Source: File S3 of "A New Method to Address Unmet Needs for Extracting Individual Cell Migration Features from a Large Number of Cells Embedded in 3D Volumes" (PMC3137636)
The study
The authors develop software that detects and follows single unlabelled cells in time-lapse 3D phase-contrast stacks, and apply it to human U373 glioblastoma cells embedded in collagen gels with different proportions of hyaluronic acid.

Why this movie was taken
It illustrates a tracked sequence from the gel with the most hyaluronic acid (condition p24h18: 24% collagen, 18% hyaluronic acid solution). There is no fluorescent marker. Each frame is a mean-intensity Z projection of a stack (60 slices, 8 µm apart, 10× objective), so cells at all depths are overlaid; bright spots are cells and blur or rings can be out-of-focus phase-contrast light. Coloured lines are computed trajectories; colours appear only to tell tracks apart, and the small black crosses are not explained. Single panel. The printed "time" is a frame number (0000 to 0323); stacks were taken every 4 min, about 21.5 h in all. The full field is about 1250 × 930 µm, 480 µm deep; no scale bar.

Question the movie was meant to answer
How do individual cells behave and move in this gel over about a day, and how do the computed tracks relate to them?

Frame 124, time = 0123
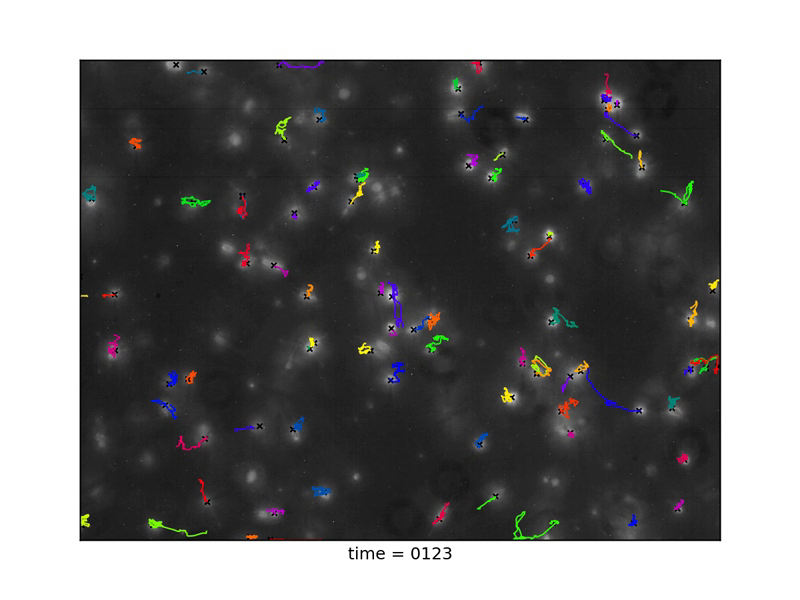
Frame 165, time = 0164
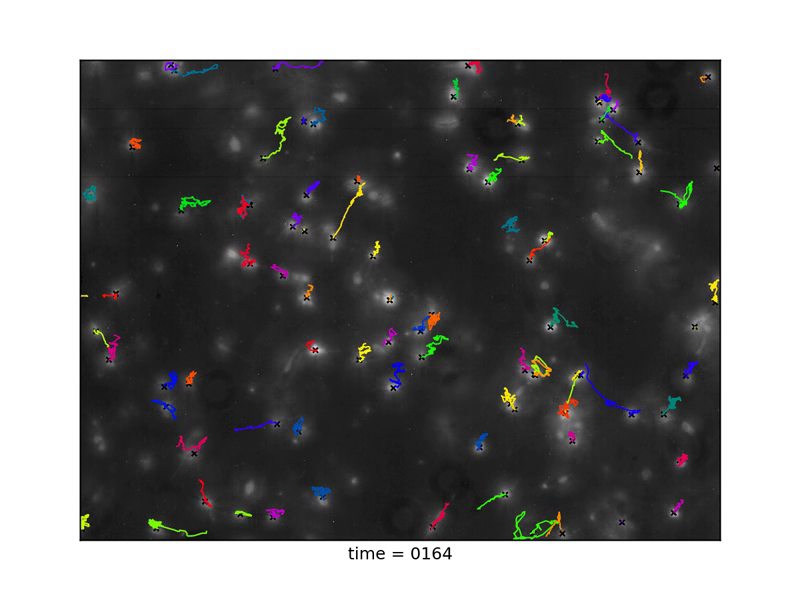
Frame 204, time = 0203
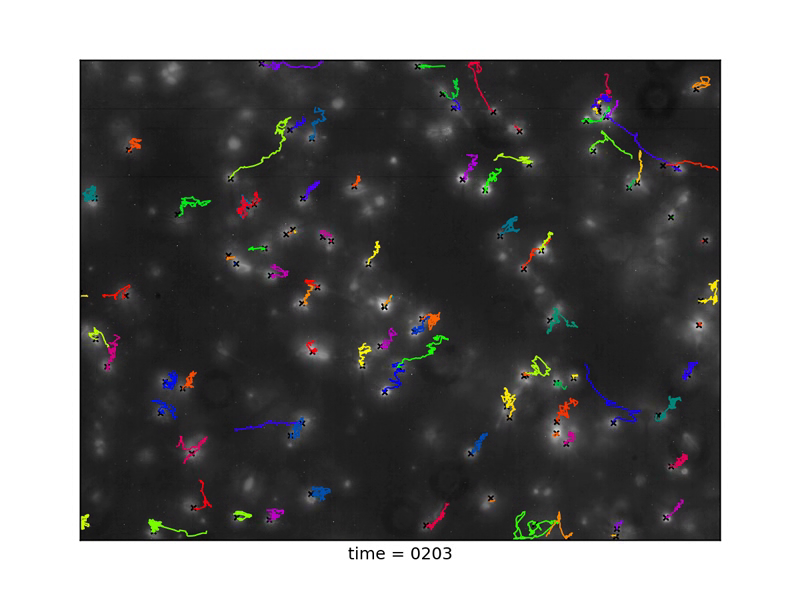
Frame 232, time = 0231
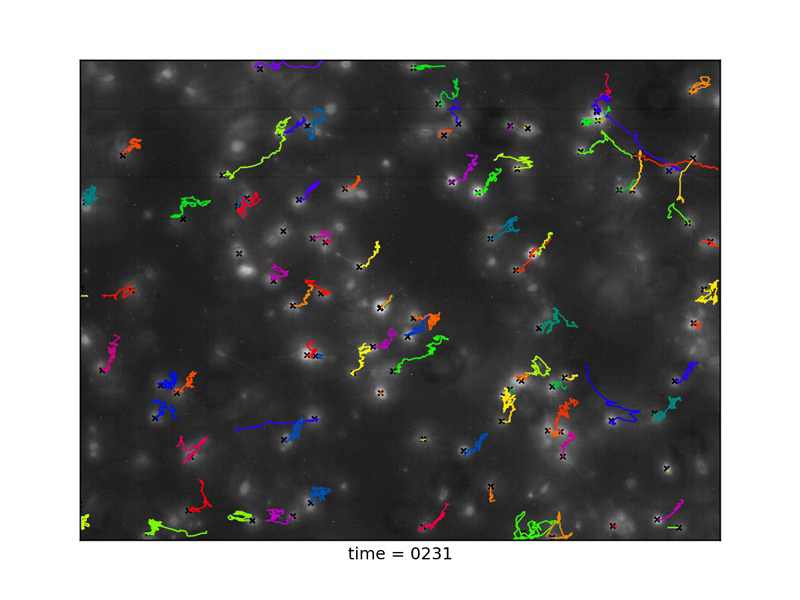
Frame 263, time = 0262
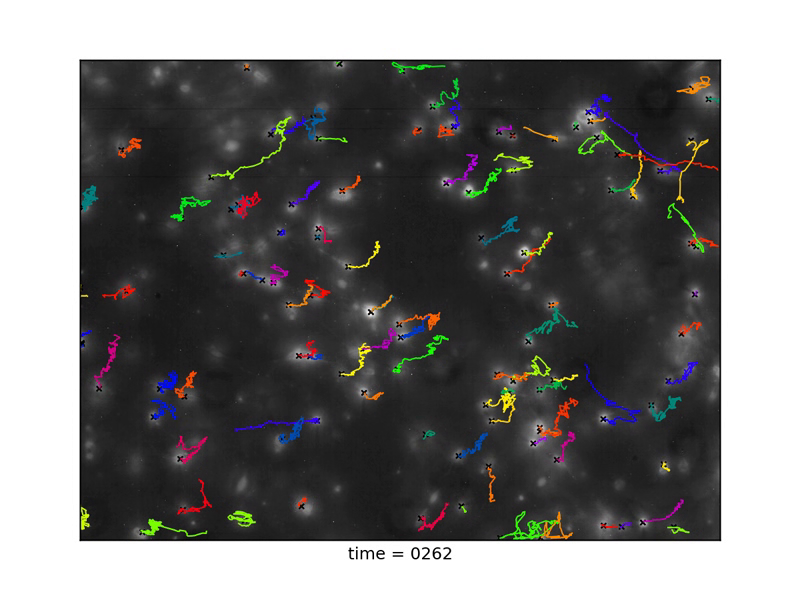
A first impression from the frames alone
A multi-cell corridor at upper right used in both directions. Seen in frames: a cell leaves the cluster toward the lower right, a process and then a body extend on toward the right edge, and another cell later enters from that edge and moves the opposite way. The resulting tracks join or overlap along nearly one line, and other paths cross at about the same place. Inference: this goes beyond one cell retracing its own route and suggests a lasting structure, such as an aligned fibre bundle, a channel opened by an earlier cell or a gel interface, which sets an axis without setting a direction. Projection could superimpose paths at different depths, and identity swaps could make a route look continuous.

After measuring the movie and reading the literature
Apparent two-way cell lane is two depths overlaid
Two brain-cancer cells that seem to use one lane in opposite directions are about 370 micrometres apart in depth, according to the authors' own 3D rendering, so the lane comes from flattening the volume into one picture.

The question was whether several glioblastoma cells shared one lasting route through the gel in both directions. They did not: the two cells that make up the apparent corridor (2 of 2) lie at different depths.

Both cells are real. With the overlays painted out, one body leaves the upper-right cluster, pauses, and moves lower right, while a dimmer one enters from the right edge and moves left. They cross in projection at frames 197-203. The first then stops; the second moves on at about 118 µm/h for half an hour before slowing.

Several details already weakened the corridor. The first body stops about 72 µm short of the edge from which the second came. The passes are simultaneous. The headings differ by about 20 degrees, and the paths lie within 10 µm for only about 60 of 200 µm. Random local shifts give that overlap in 5-7% of trials, a borderline result. The yellow track crosses transversely.

Depth decides it. File S4 renders tracks of this condition in a rotating volume. I fitted its camera to the axis ticks with about 0.5 pixel error. A first search for a match was inconclusive. Requiring one colour along a whole path, the blue path fits a green track at slices 9-10 and the red path a lime track at slice 56, both better than eight shifted controls each. Timing agrees: the lime track starts at about the frame at which red enters, and 99.7% of its path is coloured after the expected arrival against 4.6% before. Blue is noisier, 92% against 22%. A time-resolved scan over depth again gives slices 10 and 56, above all controls. At 8 µm per slice the separation is about 370 µm, against a cell diameter of about 20 µm.

This also explains why the tracker, which ends tracks when cells come very close, ended neither. The halt at the crossing is then most simply a coincidence, although its cause is untested. The match rests on two tracks and on hand-read way-points; the third crossing cell's depth could not be determined. No test of fibres or proteolysis was possible, and none is needed for this pair.

The paper plots the crossing lines in Fig 9a without depth and makes no corridor claim. Guidance in made collagen microtracks (PMC9110550) and head-on cell collisions (PMC3773336) are known elsewhere, but this movie is not a case of either. Nothing new remains. The useful lesson is methodological: crossings in a mean-Z projection of a 480 µm volume need depth before being read as shared paths.

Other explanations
(a) Lasting fibre, channel or interface used by both cells: about 2%. For: a process preceded blue along its later route; about 60 µm projected overlap. Against: depth separation; diverging ends; no fibre resolvable. (b) Contact response or walk-past: about 3%. For: timing of halt and burst. Against: depth; one event of one; blue also paused for 35 frames with no meeting. (c) Identity swap at frames 199-203: about 3%. For: blobs merge in projection and red's step rises about fourfold. Against: separate S4 tracks continue through the crossing at separate depths. (d) Phase-contrast ghost for red: about 3%. For: red lies at slice 56, near the edge of the volume, and is faint. Against: a body enters and passes in the inpainted images.

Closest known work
PMC3137636 (opened; source): Fig 9a and File S4 contain the same tracks; nothing biological is left as new. PMC9110550 (opened, passages): laser-cut collagen microtracks support single-cell invasion; same idea of a guiding channel, but HT1080 cells and made tracks. PMC3773336 (opened, passages): head-on collisions on fibronectin lines end in repolarisation, adhesion or walking past; here the cells are at different depths, so no collision is shown. PMC10980809 (search result only, not opened): microinterfaces in hydrogels guide rapid 3D migration.

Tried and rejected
First S4 matching with all tracks, any colour and constant or linear z was inconclusive: y-flipped tracks scored above 0.9 in 21% against 5% for shifted ones, and time offsets of +10 to +20 frames scored higher than zero; an overlay by eye looked like no match. I first reported that depth was unrecoverable; same-hue and time-resolved tests overturned that. Automatic red following failed after frame 200, replaced by hand-read way-points (median 1.4 px off the drawn line). Cross detectors of checks failed. Depth of the third, yellow track: best z 36-38, score 0.83, but shifted controls reach 0.90, so undetermined. No frozen frames; larger changes only at 37 and 225.

